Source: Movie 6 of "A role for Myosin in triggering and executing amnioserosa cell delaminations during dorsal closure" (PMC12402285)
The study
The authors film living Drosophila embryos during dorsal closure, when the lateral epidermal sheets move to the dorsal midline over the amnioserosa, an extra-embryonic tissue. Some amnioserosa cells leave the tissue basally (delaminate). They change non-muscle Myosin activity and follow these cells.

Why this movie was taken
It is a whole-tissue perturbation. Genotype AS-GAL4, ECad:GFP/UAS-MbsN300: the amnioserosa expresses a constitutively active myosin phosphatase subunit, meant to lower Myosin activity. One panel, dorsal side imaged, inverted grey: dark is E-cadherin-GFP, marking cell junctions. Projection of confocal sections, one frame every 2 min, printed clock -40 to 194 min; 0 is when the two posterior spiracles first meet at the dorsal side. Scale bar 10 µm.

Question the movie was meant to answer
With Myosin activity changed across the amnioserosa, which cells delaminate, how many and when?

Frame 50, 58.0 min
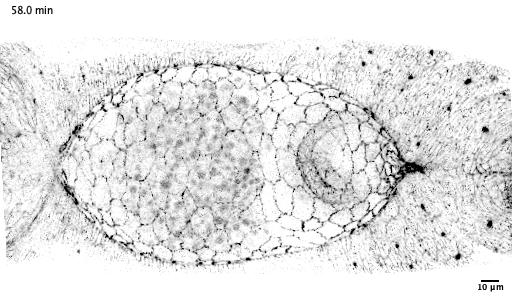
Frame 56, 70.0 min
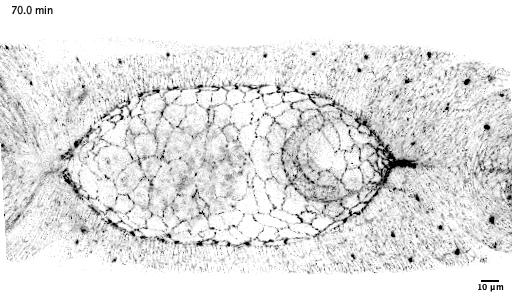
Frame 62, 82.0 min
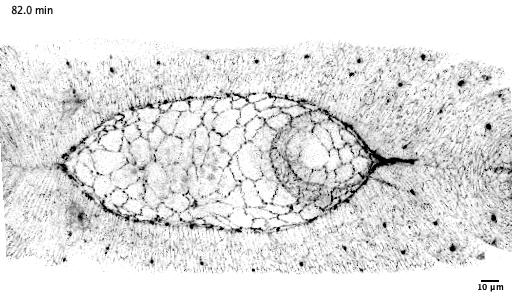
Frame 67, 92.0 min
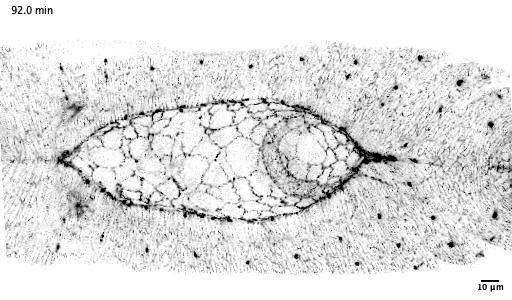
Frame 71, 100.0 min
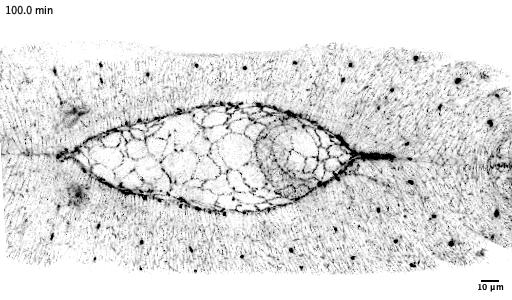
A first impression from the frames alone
Single interior losses fall in a short window although the whole sheet expresses MbsN300. In the frames, at least six interior apices close between about 74 and 96 min while neighbours stay broad. Later losses are mostly marginal or ambiguous, although interior cells remain. If the window is real, a developmental signal or a threshold of crowding may set exit time, even with tissue-wide Myosin presumably lowered. Yolk haze hides earlier losses, so the start of the window may only be a limit of detection.

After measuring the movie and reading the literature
Weak-Myosin embryos lose interior cells late
In one fly embryo with Myosin activity lowered in the amnioserosa, six interior cells close between about 74 and 96 minutes, which fits the late shift in cell loss that the authors already plot; whether this is a separate short burst is not shown, because yolk glare before it and fading junctions after it limit what can be seen.

The deciding test cannot be run here: it needs several MbsN300 embryos imaged without yolk glare and with depth. One embryo, in projection, is available. The file is very probably Movie 6, since the next file shows the small-celled ctMLCK embryo and Fig. 3B shows a matching still.

The amnioserosa is a temporary sheet from which single cells leave. The reader saw interior cells leave in a burst at 74-96 min. The closures are real: of 11 interior candidates I accept seven early ones, six of them within 74-96 min and one at 72-74. One clear closure comes later, at about 137 min; two are probable, at about 60 and 99 min, and one uncertain, at about 120. That these apices left basally is inferred.

Whether they form a window is not shown. Before about 70 min yolk glare covers the middle of the sheet, falling from 37 grey levels at 46 min to 15 at 74 and 8 at 90. After about 110 min the front junctions fade, ridge density dropping from 0.078 to 0.053. Bunching depends on which events are kept. With the eight clear ones it gives p=0.010 if the rate were constant, or 0.052 if exits follow the shrinking interior area; adding probable and uncertain ones gives 0.08-0.44. After 97 min about five events are expected at the window's rate; three or four were seen, or one by the strictest count (p=0.15). Two results lean the other way from my reading: the strict bunching test, and the absence of noticed earlier exits in yolk-free regions, where cells were not tracked singly.

The control movie shows clear interior exits at about 34-42 and 58-64 min and none noticed at 74-96. This matches what the authors plot: fewer delaminations than control before 30 min and more afterwards, in 5 MbsN300 against 11 control embryos. They also find junctional Myosin and Rho in late MbsN300 tissue, and a caspase sensor timed much as in controls. So lowered activity need not mean uniformly low Myosin at 74-96 min, though Myosin is not visible in this movie. In mosaics, MbsN300 cells leave less often than their neighbours, so Myosin level does matter.

The late timing is therefore published. What is left is possible bunching inside that late phase, in one embryo, with both edges at limits of sight. A developmental cue and a crowding threshold are both untested; one broad apex closed while smaller neighbours stayed.

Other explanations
1. A true narrow window set by a tissue-wide cue (about 10%). For: 6 of 8 clear events in 22 min; strict scan p=0.010-0.052. Against: 5 further candidates less the boundary one lie outside (1 clear, 2 probable, 1 uncertain); edges coincide with visibility limits; n=1.
2. A crowding threshold (about 7%). For: the interior area shrinks throughout. Against: not measured cell by cell; B was a broad apex at 58 min and closed while smaller neighbours stayed. Not refuted.
3. Late junctional Myosin and Rho drive the exits: compatible with the best explanation and seen by the authors in late MbsN300 tissue; untested in this movie, which has no Myosin channel.
4. Focus or segmentation artefact (about 3%). Against: polygons shrink over consecutive frames and neighbours meet. G is the weakest.

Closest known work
PMC12402285 (source, opened) is nearest: same embryo, same cells; late, more frequent delamination under MbsN300. Left as new: only possible bunching inside the late bin and restriction to interior cells, neither established. PMC3997421 (opened by search terms): MbsN300 in the amnioserosa and tissue contraction; the passages returned contain nothing on delamination timing. PMC10775355 and PMC3174941: search results only, not opened.

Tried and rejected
Automatic watershed plus optical-flow tracking: rejected because it lost visibly persistent cells; none of its disappearances were used. Dark spots at (200,112) and (168,104), 32-60 min: the first persists too long to date an exit, the second has no visible closing apex. Yolk-free anterior and posterior regions before 74 min: no clear interior closure noticed, which leans against a constant earlier rate, but cells were not tracked one by one and most exits are anterior. MOESM18 and MOESM9 as replicates: unusable.

